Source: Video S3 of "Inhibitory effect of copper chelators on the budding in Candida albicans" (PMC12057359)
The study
The authors screen microbial broth extracts for small molecules that affect the dimorphism of the fungus Candida albicans, which can grow as single budding yeast cells or as filamentous hyphae. They use time-lapse microscopy to examine how one such molecule, the actinomycete metabolite SF2768, affects its growth and shape.

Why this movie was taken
It is the washout experiment. C. albicans strain JCM1542 was cultured with SF2768 (0.09 µM according to the matching figure) in MOPS-RPMI medium for 24 h. The supernatant was then replaced with fresh medium without the compound and the culture was filmed. Companion movies show cells with solvent (DMSO) only and cells with SF2768, both filmed from 6 to 24 h. Single panel, bright-field, no fluorescent marker; grey levels are not a reporter. One image every 15 min, from 25 h 15 min to 47 h 15 min after the start of culture; the printed clock is hh:mm on that scale. 89 frames, played at 8 frames per second. The methods give a 20× objective; no scale bar is visible in the frames supplied.

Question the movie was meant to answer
Once SF2768 is removed, does the growth or form of the fungus change, and if so how and when?

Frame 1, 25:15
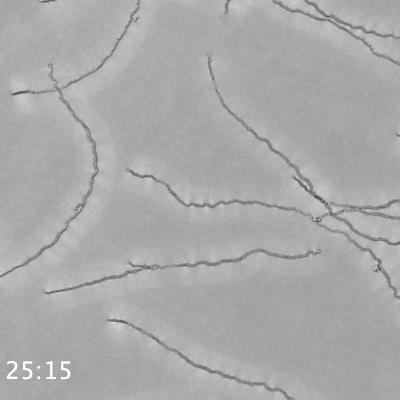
Candida albicans can grow as budding yeast or as hyphae, tubes of cells joined end to end at septa. A hypha elongates at its apex, where the polarisome and Spitzenkörper direct secretory vesicles and actin focuses wall synthesis. Cells behind the tip are often vacuolated and slow to divide, but they can later make branches or round lateral yeast just behind septa. In other work, cAMP–PKA signalling and regulators such as Efg1 and Ume6 promote hyphae, while Nrg1 and Tup1 repress them. RPMI itself favours filaments, so their presence alone does not show what SF2768 did. SF2768 is known elsewhere as an isonitrile copper chelator, so altered copper supply is a possible route to its effect, which this movie cannot test. The washout asks whether cells shaped under the compound keep their program or change it once it is gone.

About an hour after the medium change, the fungus is almost wholly filamentous. Long, narrow, sparsely branched hyphae cross open medium, some with a small rounded end that is probably the founding yeast cell. Short side branches and a few tiny clusters of round cells on the filaments show that lateral outgrowth is possible but rare. Whether the tips are extending cannot be judged from one frame.

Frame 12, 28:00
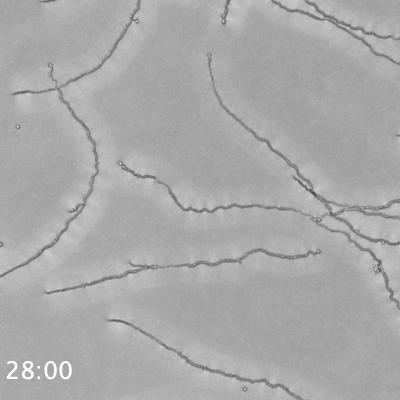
The hyphal tips have almost stopped advancing, and the fungus is beginning to make small round outgrowths. Three tapered ends, the likely apices, stay put for nearly three hours, and two others gain only about two cell widths. In the companion culture still holding SF2768, tips advance roughly two to three cell widths an hour up to 24 h, so this pause is probably new since the medium change. Three rounded ends also stay put, as founding yeast cells would. The two ends that moved were narrow at first and from about 26:45 carry round cells, so a rounded end alone no longer marks a founder. Small round bumps also appear along a few flanks, and one short side outgrowth already present lengthens into a row of small cells.

Growth is probably being redirected from old apices to new sites, with septins and actin building constricted necks; whether these outgrowths will stay buds or become tubes cannot yet be told. Loss of SF2768, the medium change itself or culture age could each be the trigger. A few single round cells now lie in open medium. They may be shed buds or drifting yeast, since no detachment is seen.

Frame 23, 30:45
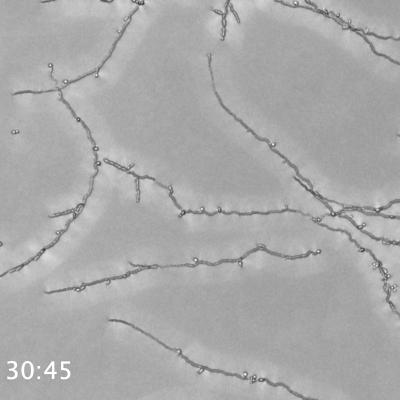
Subapical compartments all along the old filaments are now resuming polarised growth, and their outgrowths take two forms. From about 29:15, round buds multiply along most filaments, often well apart, as expected if they arise beside septa, which are not resolved here. Elsewhere, outgrowths become tubes. One filament sends out a side branch by 29:45 that lengthens steadily to 30:45, while its bud-bearing end extends as a thicker, apparently segmented chain, perhaps pseudohyphal. A second bud-bearing end does the same and forks. Tube growth therefore continues beside budding, though several other original tips remain still.

Subapical compartments are known to wait in G1 until lateral yeast emerge (PMC8139900), so these have probably re-entered the cell cycle, with Cdc42 and septins setting up new growth sites; how long growth stays polarised would then decide between bud and branch. Buds and branches return together, which looks more like release of a block on new growth sites than a simple switch from hypha to yeast. Fresh nutrients could contribute, but the solvent-only companion makes both without a medium change, and SF2768-treated hyphae there show almost none up to 24 h. A free round cell has become a pair, probably by budding, so yeast-form growth also occurs off the filaments.

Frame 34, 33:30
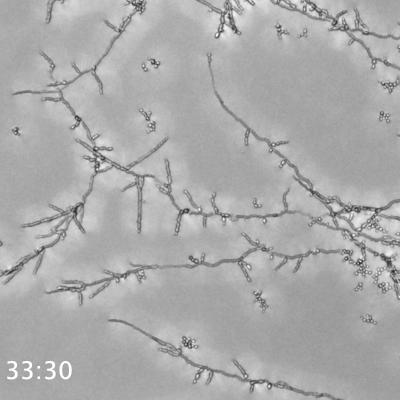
The old filaments are now rebuilding the colony from their flanks, with two products: side branches and free yeast clusters. Many outgrowths that looked like buds have lengthened into tubes, most noticeably after about 31:45, so buds and branches were partly early and late stages of the same outgrowth. Cdc42-directed secretion probably stays focused at these new tips, while several original apices, including that of the lowest filament, remain still. New tubes also leave two rounded ends, one from about 31:30, so cells that are probably the founding yeast have germinated again after long quiescence. The segmented chain keeps extending past its neighbour.

Elsewhere growth stays yeast-like. The free pair has become a small cluster, probably by budding. At 32:15 a group of about five round cells lies just clear of a yeast-bearing flank where none lay 15 min earlier, probably a released cluster, and round cells then pile up beside the crowded filaments. Other clusters appear in open medium already multicellular, so they probably drifted or settled there after release, though their origin is unseen. Both forms arise in the same medium, suggesting local cell state influences fate; washout and nutrient renewal remain unseparated.

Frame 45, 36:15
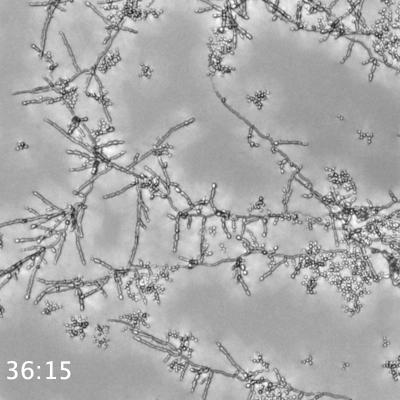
Yeast-form growth is now overtaking filament growth, and some of the young branches are changing form as well. Round cells roughly quadruple across the field, doubling in about 80 min. The solvent-only companion doubles about as fast at a similar density, so budding at a normal rate can supply most of them. Loose masses expand fastest beside the crowded filaments, especially from about 34:30, probably also by trapping released cells. Settling must matter in places: the end of the long isolated filament gains a whole cluster between 35:15 and 35:45, too abruptly for budding there alone, and several free clusters shift position as they enlarge.

Many side branches still lengthen as smooth tubes. Others, most clearly on the middle filament, end in a swollen, round cell and carry small buds or secondary branches on their flanks. Polarised secretion at these tips is probably giving way to rounder growth with constricted septin necks, as weaker hyphal signalling and rising Nrg1 activity would predict. One branch can thus yield tube and rounded cells in sequence. The lowest filament's original tip remains still. Crowding, through quorum signals such as farnesol, could contribute, although in the solvent-only culture yeast appear while filaments are still sparse.

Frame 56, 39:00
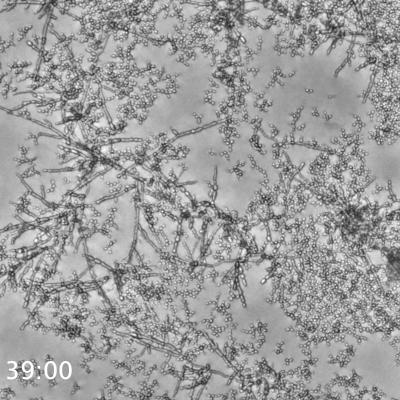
Yeast-form budding now dominates growth, and round cells come to outnumber filament cells. Their number roughly triples by 39:00, about one and a half to two rounds of budding, and the covered surface doubles to nearly four-fifths of the field. The mass beside the crowded filaments spreads outward throughout, with daughters pushing the edge and arriving cells adding to it. Its core darkens after about 38:00, probably as cells stack in layers. From about 37:15, small clusters become common in open medium; many appear already multicellular or shift position, so release and settling probably seed new sites that then bud. In other work, raising Pes1 or Nrg1 increases such yeast release from hyphae (PMC6106089).

Filament growth has not ended, and rounding of a tip is not final. One upright branch ending in a round cell sends a thin tube from that cell at about 37:30, and the tube is three to four cell widths long by 39:00, so polarised secretion can restart after rounding. A few other side branches lengthen markedly as smooth tubes, while some, including another with a rounded end, advance little. Both growth modes therefore coexist in the same medium. Yeast now hide much of the isolated filament.

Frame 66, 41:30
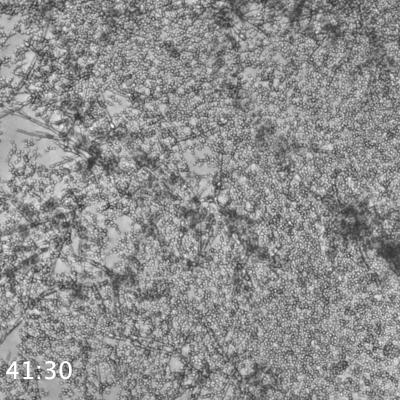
Yeast cells now form an almost continuous layer over the old filament network. Covered surface rises from about four-fifths at 39:00 to nearly nine-tenths by 39:45 and almost all of the field by 41:00. That is no faster than budding at the earlier rate could supply, so budding alone could account for the total. Cells are also redistributed: clusters in open medium change place, so drift, settling and pushing by neighbours probably decide where gaps fill. By 41:00 only pockets and the margin farthest from the mass stay open. Darker patches suggest that cells are stacking, so covered area no longer tracks division.

Filaments are being outnumbered and buried rather than visibly converted. The upright branch lengthens as a smooth tube until about 40:15, then round cells gather at its tip and flanks, either budded or trapped. A shorter branch gains slightly, and the long oblique one stays put. Farnesol from crowding could favour yeast here, but the solvent-only companion reaches a similar layer by about 20 h, so no special effect of earlier SF2768 exposure is needed.

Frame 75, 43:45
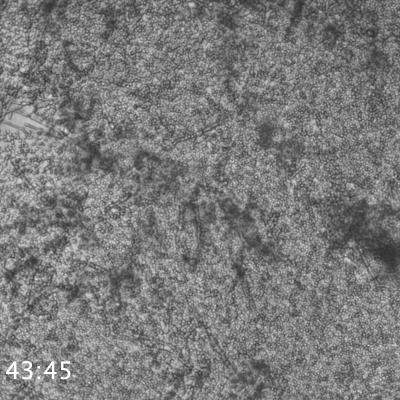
The yeast population has filled nearly all the remaining surface and now grows mainly in depth. Most open pockets close by about 42:15 to 42:45, including the far margin, which fits continued budding plus cells settling or being pushed into gaps. After that the layer grows darker and single-cell outlines blur, probably because cells overlap in several layers out of focus. Coverage is therefore saturated, and a slower visible change need not mean slower division, though nutrient depletion could soon limit it.

One pocket between converging, nearly bare filaments shrinks but stays open at 43:45. Perhaps those compartments made few lateral yeast, or the bundle shields the surface from settling cells.

Old filaments fade under the yeast but still show as dark strands, supporting burial over conversion. A few strands deeper in the layer look more distinct by 43:45; they could be filaments shifted by the crowd or new hyphal growth, since no tip can be followed.

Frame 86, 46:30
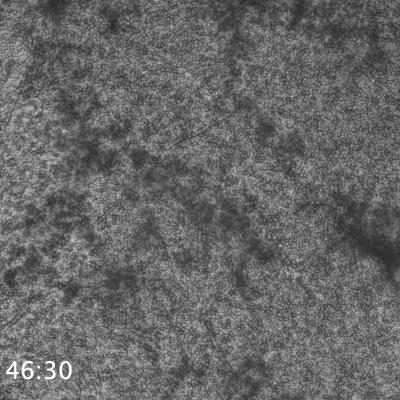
The yeast population is completing its cover of the surface and still seems to be adding cells in depth. The last large pocket, between the nearly bare filaments, keeps shrinking, breaks into small holes by 45:00 and is filled between about 45:30 and 46:00, so the bundle only delayed colonisation. A much smaller bright opening beside the uppermost of these filaments remains at 46:30 and may still be bare surface. Budding at the pocket's edge, cells pushed in by crowding and settling could each have filled it.

Elsewhere the layer darkens steadily and looks more even, probably as cells overlap, while the thickest patches hold their places, suggesting a packed layer with little flow. Division rate cannot be read from this, and nutrients may be running low.

The strands I flagged as possible new hyphae mostly fade instead of lengthening, which favours older filaments being buried, though hyphae deeper down could be hidden. Round-cell growth probably persists through this interval.

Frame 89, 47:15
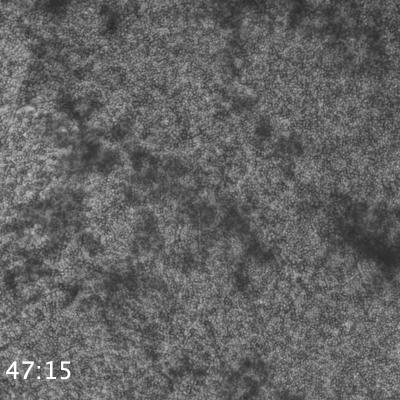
The yeast population has reached a packed layer over almost the whole surface, and its arrangement changes little in these last 45 minutes. One small bright opening beside a buried filament is still visible at 47:15, so cover is nearly but not certainly complete. The few filament segments still traceable at 46:30, including the short oblique one near the middle of the layer, fade further, probably as yeast accumulate over them. The thickest patches hold their places, so the layer neither flows nor sheds visibly. The layer keeps darkening by about 6% an hour, close to its pace over the previous hours, which fits continued thickening, though illumination drift is not excluded. Growth arrest is therefore not indicated, nor ruled out.

Across the movie, filaments formed under SF2768 stayed viable: lateral buds and branches appeared within hours of washout, and yeast growth dominated by about 39:00. Since buds and branches both returned, SF2768 probably restrained new lateral growth rather than only enforcing a hyphal program. The solvent-only companion runs through the same stages without a medium change or earlier SF2768, so washout seems to restore the usual course. A matched medium change retaining SF2768 would still be needed to exclude nutrient renewal as the trigger.

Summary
*Candida albicans* enters the movie as long, narrow, sparsely branched hyphae (25:15). Hyphae lengthen by secretion focused at the apex, yet most original apices barely advance in the first hours. Growth instead restarts along the flanks: small outgrowths appear by 28:00, and by 30:45 many filaments bear round buds while a few send out side branches. Quiet subapical compartments have probably re-entered the cell cycle, with Cdc42 and septins setting up new growth sites. Many buds lengthen into branches by 33:30, and rounded ends that are probably founding yeast send out new tubes. Round cells then double about every 80 minutes, slightly slower by count later, and dominate by 39:00 although some branches still extend. Budding can supply most of this rise, while release and settling probably help it spread over nearly all the surface by 41:00 to 43:45. The layer then appears to thicken, burying the filaments and leaving at most a tiny opening at 47:15. Most old filaments are overgrown by yeast, with no visible conversion into yeast.

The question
Yes, growth and form both change after washout. Lateral outgrowth starts within about three hours (28:00), is widespread by 30:45, and gives a mostly yeast population by 39:00. Cells shaped under SF2768 were therefore viable and not locked into hyphal growth. The cause is only partly settled by this movie, but the companions help. With solvent alone, and no medium change, the fungus makes the same buds, branches and yeast and covers the field by about 20 h. With SF2768, bare hyphae keep extending to 24 h with almost no lateral growth. Washout thus seems to restore the usual course, about 20 h late. Because buds and branches return together, SF2768 probably blocked new lateral growth more than it enforced a hyphal program; a review reports that treated cells fail to bud or branch and that copper restores both (PMC13500777). In the copper companion, branching and yeast growth also spread with no medium change described, though yeast were already present. A matched change into medium containing SF2768, filmed over the same hours, is still needed. Possible growth arrest after 43:45 cannot be judged.

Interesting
First, old apices stay quiet while compartments behind them regrow; the lowest filament's tip is in the same place at 25:15 and 36:15, although apices still in SF2768 advance two to three cell widths an hour. The medium change may have disturbed tips, or they lost polarity machinery or died. I am confident of the pattern at most ends, not of the cause. Labelled Spitzenkörper and septin proteins, a viability dye and a mock change would test it.

Second, many side branches look thicker and more segmented than the original hyphae, and one branch that ended in a round cell regrew a smooth tube from it at about 37:30. Pseudohyphal growth is possible, but solvent-only filaments look similarly wide, so this may be the usual form in this medium. I am moderately sure; cell-wall and nuclear staining, with reporters for *HWP1* and *NRG1*, would show constrictions, division sites and program.

Third, yeast dominate beside the initially crowded filaments, while branches are commoner around the sparser ones (39:00). Round cells already sat on a crowded filament at 25:15, so a head start may explain this; farnesol or trapping of released yeast are alternatives. The companion with farnesol plus SF2768 (0.03 µM) grows as yeast clusters, so farnesol can act even under the compound, but I am unsure it does so here. Varying filament density and perfusing the medium while tracking labelled yeast would separate signalling from settling.

